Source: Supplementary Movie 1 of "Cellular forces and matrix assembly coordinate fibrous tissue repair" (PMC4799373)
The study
The authors grow small 3D tissues of NIH-3T3 mouse fibroblasts in type I collagen, suspended between flexible vertical PDMS cantilevers, cut a full-thickness hole in them with a microdissection knife, and film what follows.

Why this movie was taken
If Movie 1, it is part of the basic description of how a wounded microtissue behaves. Single panel, grey-scale, apparently phase contrast, with no fluorescent marker. The tissue is anchored around the cantilever caps; the open area inside it at the start is the cut gap. 49 frames, one every 30 min, from 0 to 24 h on the printed clock. Scale bar 100 µm.

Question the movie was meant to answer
How do the gap and the surrounding tissue change, if at all, in size, shape and position during the 24 h after wounding?

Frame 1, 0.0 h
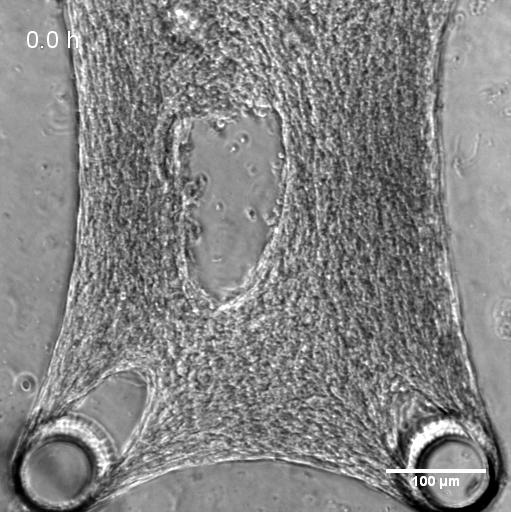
The tissue is a thin sheet of NIH-3T3 fibroblasts in a collagen I gel that the cells have compacted. The fibroblasts pull on collagen with actomyosin through integrin adhesions, and because the flexible cantilevers resist, the sheet holds a standing tension. The frame shows the signs of that balance: the free edges bow inward between anchorages, and the cells and matrix in the flanks run lengthwise, in line with the expected main stress, while the texture below the gap is less ordered.

The cut has removed a full-thickness piece about 190 µm long and 95 µm wide, leaving no visible sheet across it. With no substrate spanning the hole, cells cannot simply crawl over it as in a scratch assay; they would have to move around its rim, carry matrix with them, or draw the edges in by contraction. The experiment tests whether they can do so, and how tension reshapes the gap.

The wound looks fresh. Rounded, probably damaged or loosened cells cling to its ragged sides, and a slit beside the upper rim suggests a partly torn strip. The far side is already smoother, perhaps because tension has pulled it taut. The smooth-edged opening beside one cantilever is probably an anchorage void rather than a cut.

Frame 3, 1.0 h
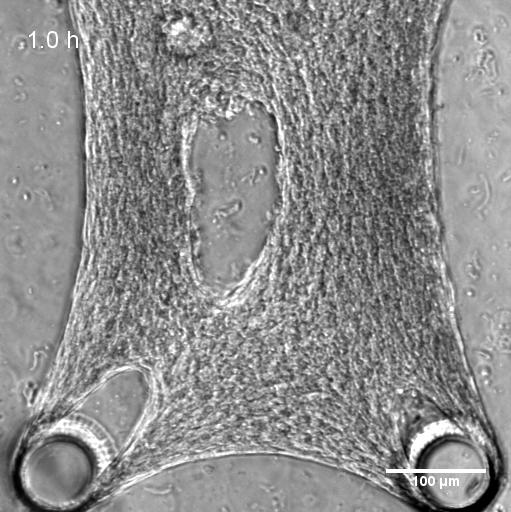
The wounded sheet has begun to draw in as a whole, carrying the wound edges with it. The flank on the torn side moved toward the gap by roughly 7 µm at its outer border and about as much at its wound edge, and its inner texture moved with them, so this band shifted sideways with little change in width; the opposite flank moved less, about 3 to 4 µm. The waist lost about 10 µm in this hour, the gap narrowed by about a tenth, and the free edge between the cantilevers also pulled inward by about 6 µm, while the caps stayed put.

Coordinated movement within an hour is too fast for cell division to explain. It fits actomyosin contraction, or passive settling of a tense cell–collagen sheet after the cut; these frames cannot separate the two.

The torn slit had shortened by 0.5 h, though part of it was still open, and is no longer visible. That side of the rim has become a smoother, bright band as clinging rounded cells disappeared from it, perhaps shed into the medium. The upper rim remains ragged, with rounded, loosely packed cells.

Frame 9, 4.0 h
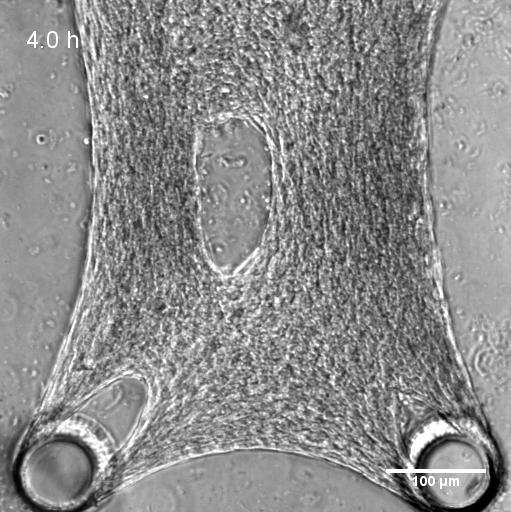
The fibroblasts are now closing the gap from its rim as well as drawing in the whole sheet. Both flanks moved inward by about 7 to 8 µm while keeping nearly the same width, so the gap narrowed from roughly 86 to 71 µm mainly because the bands on either side shifted inward, now about equally. The gap also shortened, from about 180 to 153 µm, and lost between a quarter and a third of its area.

Most of the shortening came from the tapered lower end, chiefly after 2.5 h. It advanced some 18 µm, while both the free edge between the cantilevers and the tissue 25 to 60 µm behind the tip moved only about 5 µm. The sheet there was therefore not hauled forward with the tip; cells, with or without new matrix, were added at the rim. In this type of microtissue, fibroblasts are known to migrate into a knife cut, smooth its edge and lay down a fibronectin-rich provisional matrix (PMC10017124). Rim tension, which pulls hardest where curvature is sharpest, could help.

The ragged upper rim tidied into a smooth arc of edge-aligned tissue, and the cell clump above it disappeared by 3.5 h, either shed or absorbed.

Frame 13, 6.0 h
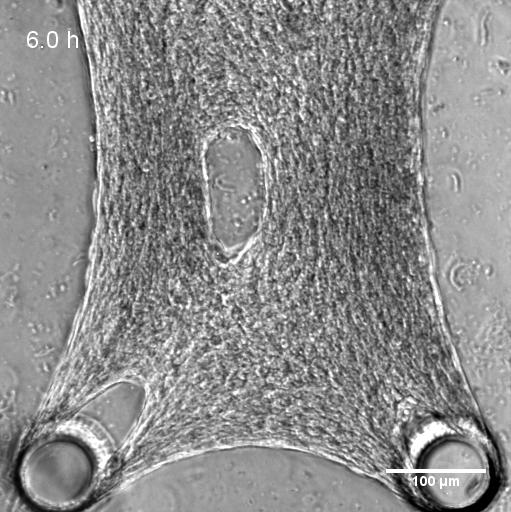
The wound rim now does more of the closing than it did earlier. The gap narrowed from about 71 to 56 µm and shortened from about 153 to 123 µm, losing over a third of its area in two hours, faster than before. Both outer borders still drew in by about 6 µm, but the wound edges moved farther, most clearly on the once-torn side, so that flank widened slightly. Whole-sheet contraction therefore no longer accounts for all of the narrowing.

The fibroblasts also blunted the gap's corners: the squared upper corner became a smooth curve between 5 and 6 h, and the lower tip advanced about 20 µm while the free edge between the cantilevers moved only about 3 µm. A bright band, probably edge-aligned cells and matrix, now wraps nearly the whole rim and doubles at the tip, as if strands span the corner. This fits tension along the rim and cells bridging or crawling across concave corners; the frames cannot separate them.

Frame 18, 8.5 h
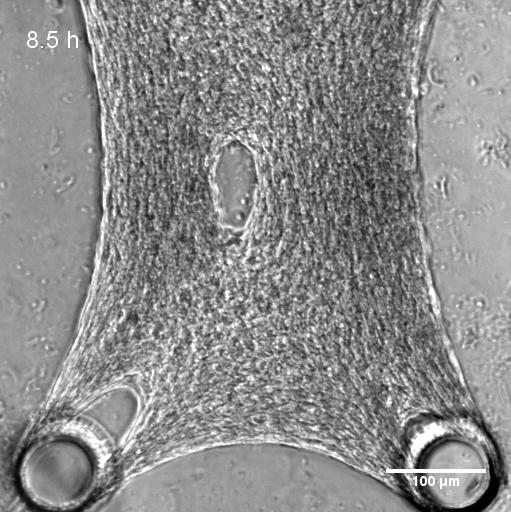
The fibroblasts keep closing the gap at a similar fractional pace: it lost about half its area in 2.5 h, shrinking from about 56 to 41 µm wide and 123 to 89 µm long. The two outer borders drew in by about 11 µm combined, some two-thirds to three-quarters of the narrowing, and the flanks widened by a few micrometres to supply the rest. Contraction of the sheet and advance of the rim into the gap therefore still work together.

Closure from the ends remains local. The lower end advanced about 20 µm, but the tissue 25 to 60 µm behind it moved only 5 to 7 µm and the free edge between the cantilevers about 3 µm; the upper arc now also moved in, by about 14 µm, against some 3 to 5 µm for the tissue above it. At the lower tip, the inner of the two strands became the new rim by 7 h, tissue filled the corner behind it, and streaks of aligned tissue remain there. This favours cells bridging the corner and adding new tissue, probably under tension, over the sheet being pulled along. The once-torn rim turned lumpy from 7 h, perhaps from cells rounding or protruding.

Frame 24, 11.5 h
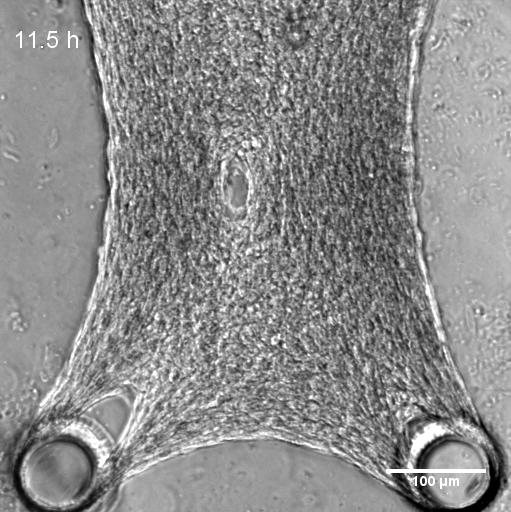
The fibroblasts keep narrowing the gap at a nearly steady rate: it went from about 41 to 26 µm wide and 89 to 55 µm long, losing some 60% of its area in 3 h. The two outer borders drew in by about 10 µm combined, roughly two-thirds of the narrowing, and the flanks widened by a few micrometres, so sheet contraction still leads at the sides and the rim adds the rest.

Shortening is now about equal from both ends, roughly 15 to 18 µm each, while the lower free edge rose only about 4 µm and the tissue 25 to 60 µm behind either end moved only about 2 to 6 µm. Tissue above the wound curves around the rim in arcs, as expected if cells are added behind an advancing, tense edge. The lumpy rim had smoothed by 9 h, and the streaks below the lower tip later blended into the sheet.

The opening beside the cantilever also shrank, so closure is not unique to the cut. A few bright, rounded cells above the wound at 11.5 h could be dividing, dying or detaching.

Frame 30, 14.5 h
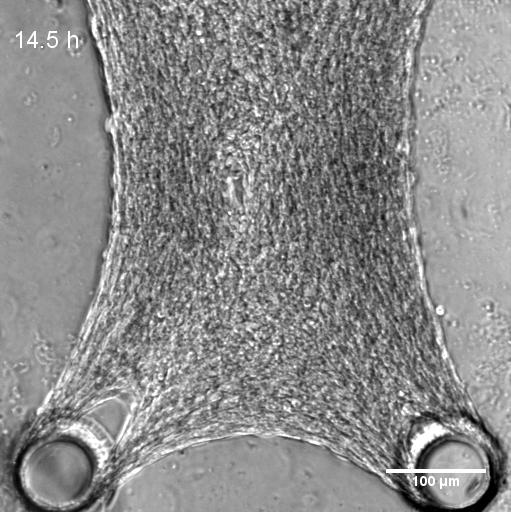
The fibroblasts have nearly sealed the wound. The gap shrank from about 26 by 55 µm to a slit near 10 by 28 µm, losing roughly 80% of its area in 3 h. It is unclear whether the faint slit is still open through the full thickness.

Bridging shows most clearly now. By 12 h a straight, taut-looking strand cut diagonally across the upper corner. It had become the rim by about 13 h, and the corner behind it filled. Most of the shortening therefore came from the upper end. The strand could be a stretched cell, a cell chain or a matrix fibre under tension.

Whole-sheet contraction continued at nearly the same rate and again explains only part of the narrowing: the outer borders drew in about 9 µm combined, against the gap's loss of roughly 15 µm. The bright round cells above the wound were no longer distinct by 12 h, their fate unresolved. Coarse, disordered tissue remains there, so closure is running ahead of realignment with the lengthwise flanks.

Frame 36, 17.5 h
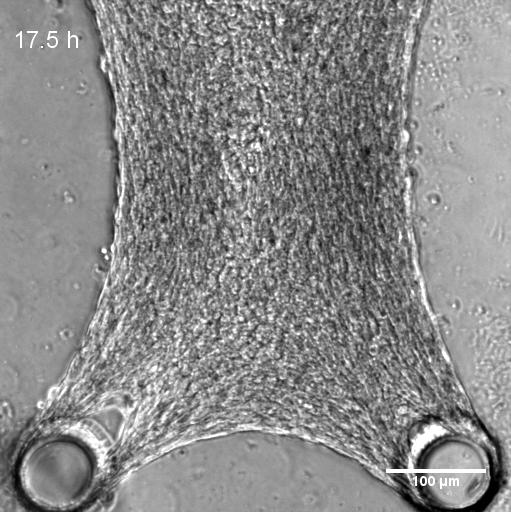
The fibroblasts have closed the wound. The slit was clearly recognisable at 15 h, only a doubtful dark cleft under 10 µm long at 15.5 h, and gone at 16 h; continuous tissue now spans the site. A transmitted-light view at one focus cannot show whether the seal is complete through the full thickness, or how strong it is.

The sheet kept drawing in after the slit vanished. Its waist narrowed by roughly 8 µm, slightly less than the 9 µm of the previous 3 h, and the lower free edge rose about 4 to 5 µm. With no gap left to absorb this, the tissue itself must be compacting, thickening or lengthening beyond the view. Probably actomyosin tension persists throughout the sheet, so contraction is not driven only by the open wound.

Repair is structurally unfinished: coarse, rounded texture persists at and just above the closure site, while the flanks remain aligned lengthwise. The cells there are probably still crowded or poorly aligned, with matrix yet to be reorganised. The opening beside the cantilever also kept shrinking as its upper corner filled.

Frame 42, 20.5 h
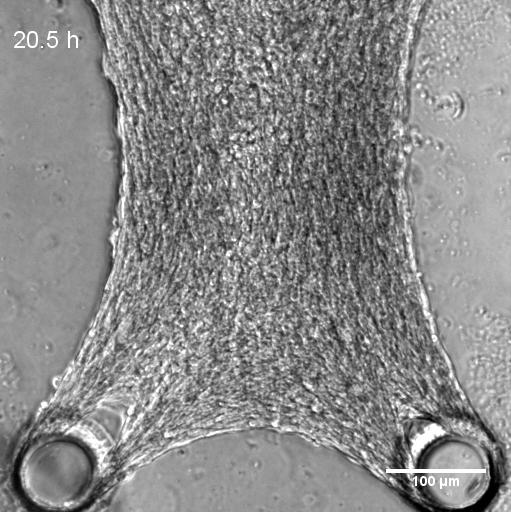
The closed tissue is settling: whole-sheet contraction is a little slower, with the waist narrowing about 5 µm in 3 h, against roughly 8 µm in the previous interval, and the lower free edge rising only about 1 to 2 µm. The fibroblasts are probably approaching a new balance between their actomyosin pull and the resistance of the compacted collagen and cantilevers. The site stays covered and does not reopen, so the seal withstands whatever tension remains.

The repair region is blending in. The coarse, rounded patch at the former gap is fainter and less distinct, so the surface relief or the packing of cells there is evening out. Alignment has not clearly improved: short lengthwise streaks show below the site, but the tissue at, above and below it is no more ordered along the main stress than 3 h ago, beyond variation between frames. Tissue just above it remains almost without direction while the flanks stay lengthwise, so remodelling lags well behind closure. The opening beside the cantilever remains, with little further shrinkage.

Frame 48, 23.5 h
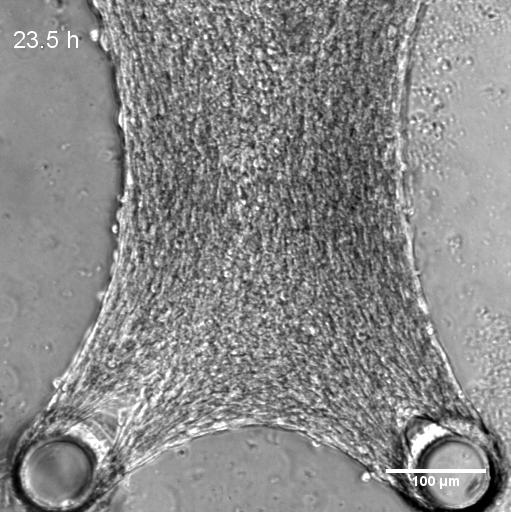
The closed tissue holds and keeps contracting slowly. The waist narrowed by about 5 to 6 µm in 3 h and the lower free edge rose by about 3 to 5 µm, with no reopening at the repair site. Persistent actomyosin tension against compacted collagen and the cantilevers probably explains this. The sheet is therefore near a mechanical balance, but has not clearly reached it.

Realignment has not visibly advanced at the former gap. Lengthwise order remains clear in the flanks, while the former gap and midline keep a grainy, rounded texture, and the streaks below the site are no more distinct. A slight gain in lengthwise order just above the site is small and still far short of the flanks.

The opening beside the cantilever is fainter and nearly covered, with fine strands across its upper part, so local filling in continues. Several bright, rounded bodies sit on the outer borders; one near the upper border lasts about 2 h, favouring a loosened or dying cell over ordinary mitotic rounding, though debris is possible.

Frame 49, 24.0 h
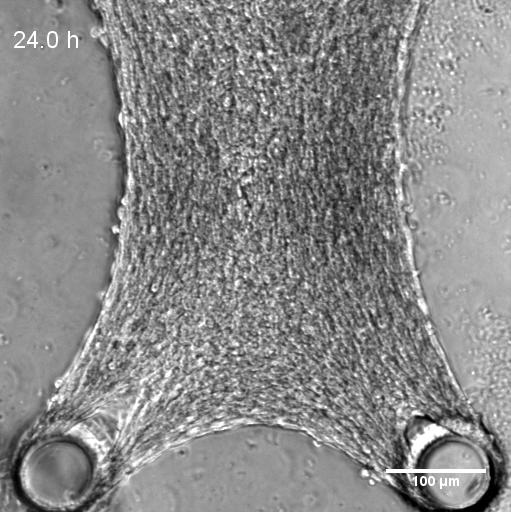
The closed tissue holds its shape over this last half hour. The waist and lower free edge moved by no more than a micrometre or two, too little to separate slow contraction from frame-to-frame variation, and the seal did not reopen. Actomyosin pull and the resistance of collagen and cantilevers are probably close to balance.

The repaired midline is still not rebuilt like the flanks: it stays grainy while the flanks run lengthwise. A short, dark, branched line, already faintly present half an hour earlier, is clearer in this coarse tissue, perhaps a surface crease or the border of an elongated cell. On the lower free edge, one rounded body now appears as a small cluster, which could be a dying cell fragmenting, a division or shifting debris.

Over 24 h, then, whole-sheet contraction and addition of tissue at the rim, most of all at the ends, closed the gap by about 16 h, and alignment lagged behind. The movie cannot show how much proliferation contributed.

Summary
NIH-3T3 fibroblasts hold this collagen sheet under tension, probably by actomyosin pulling through integrins against the cantilevers. The cut left a hole with no visible substrate across it, so closure had to come from drawing tissue inward and adding it at the rim. Both happened, in different places.

The sheet contracted fastest in the first hour, carrying the wound edges inward. The ragged rim smoothed by about 4 h and a bright, aligned band wrapped nearly all of it by 6 h. At the sides, inward shift of the flanks supplied roughly two-thirds of the narrowing from 4 to 11.5 h. At the ends, the rim advanced three to four times farther than the tissue 25 to 60 µm behind it, as strands bridged the corners and tissue filled in. The slit was last clear at 15 h and gone at 16 h. The waist narrowed from about 360 to 275 µm, at a rate that fell gradually from about 5 µm/h at 4 to 6 h to under 2 µm/h after 17.5 h. Alignment at the midline lagged behind.

Rim tension, crawling and passive recoil could not be separated. The contribution of proliferation is unknown because the treatment is uncertain; the order of the companion files hints that this may be the aphidicolin recording, but nothing in the frames confirms it.

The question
The gap closed completely as far as this transmitted-light view shows. It shrank from about 95 by 190 µm (0 h) to 56 by 123 (6 h), 26 by 55 (11.5 h) and 10 by 28 (14.5 h), and was gone by 16 h. A ragged, squared shape became a smooth oval, then a slit. Its centre stayed near the midline but shifted roughly 20 µm away from the visible cantilevers by 11.5 h, because the lower end advanced farther. The surrounding sheet narrowed by about a quarter, and its lower free edge rose roughly 35 µm, while both visible caps stayed put. The movie answers the question clearly for the visible part, but not for full-thickness sealing, strength or mechanism.

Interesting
1. *The ends closed by adding tissue, not by hauling the sheet forward.* The lower tip advanced some 18 to 20 µm per interval while tissue behind it moved about 5 to 7 µm. In a companion recording with labelled collagen, the collagen hole narrowed from about 127 to 89 px but hardly shortened, and nuclei filled it, so the infill here may also be poor in collagen. Fibroblasts in this model are known to build a fibronectin-rich provisional matrix (PMC10017124). High confidence in the motion, moderate in the infill. Test: label collagen, fibronectin and nuclei in one tissue.

2. *Waist narrowing did not depend on when the wound closed.* It slowed smoothly with no break at closure. In a similar companion recording the gap stayed open until about 22 h, yet the waist narrowed almost identically, from about 362 to 279 µm by 23.5 h. The apparently uncut opening beside one cantilever also filled in. Repair may partly reuse ongoing compaction. High confidence in the event, moderate in the meaning with two tissues. Test: film unwounded tissues, with and without blebbistatin.

3. *The repaired midline stayed grainy at 24 h beside lengthwise flanks.* Its lengthwise order did not measurably improve after closure. Covering a gap may be faster than restoring order, perhaps leaving a weak zone. Moderate confidence, because surface relief can mimic disorder. Test: image actin and collagen in 3D for several days, then stretch tissues to failure.

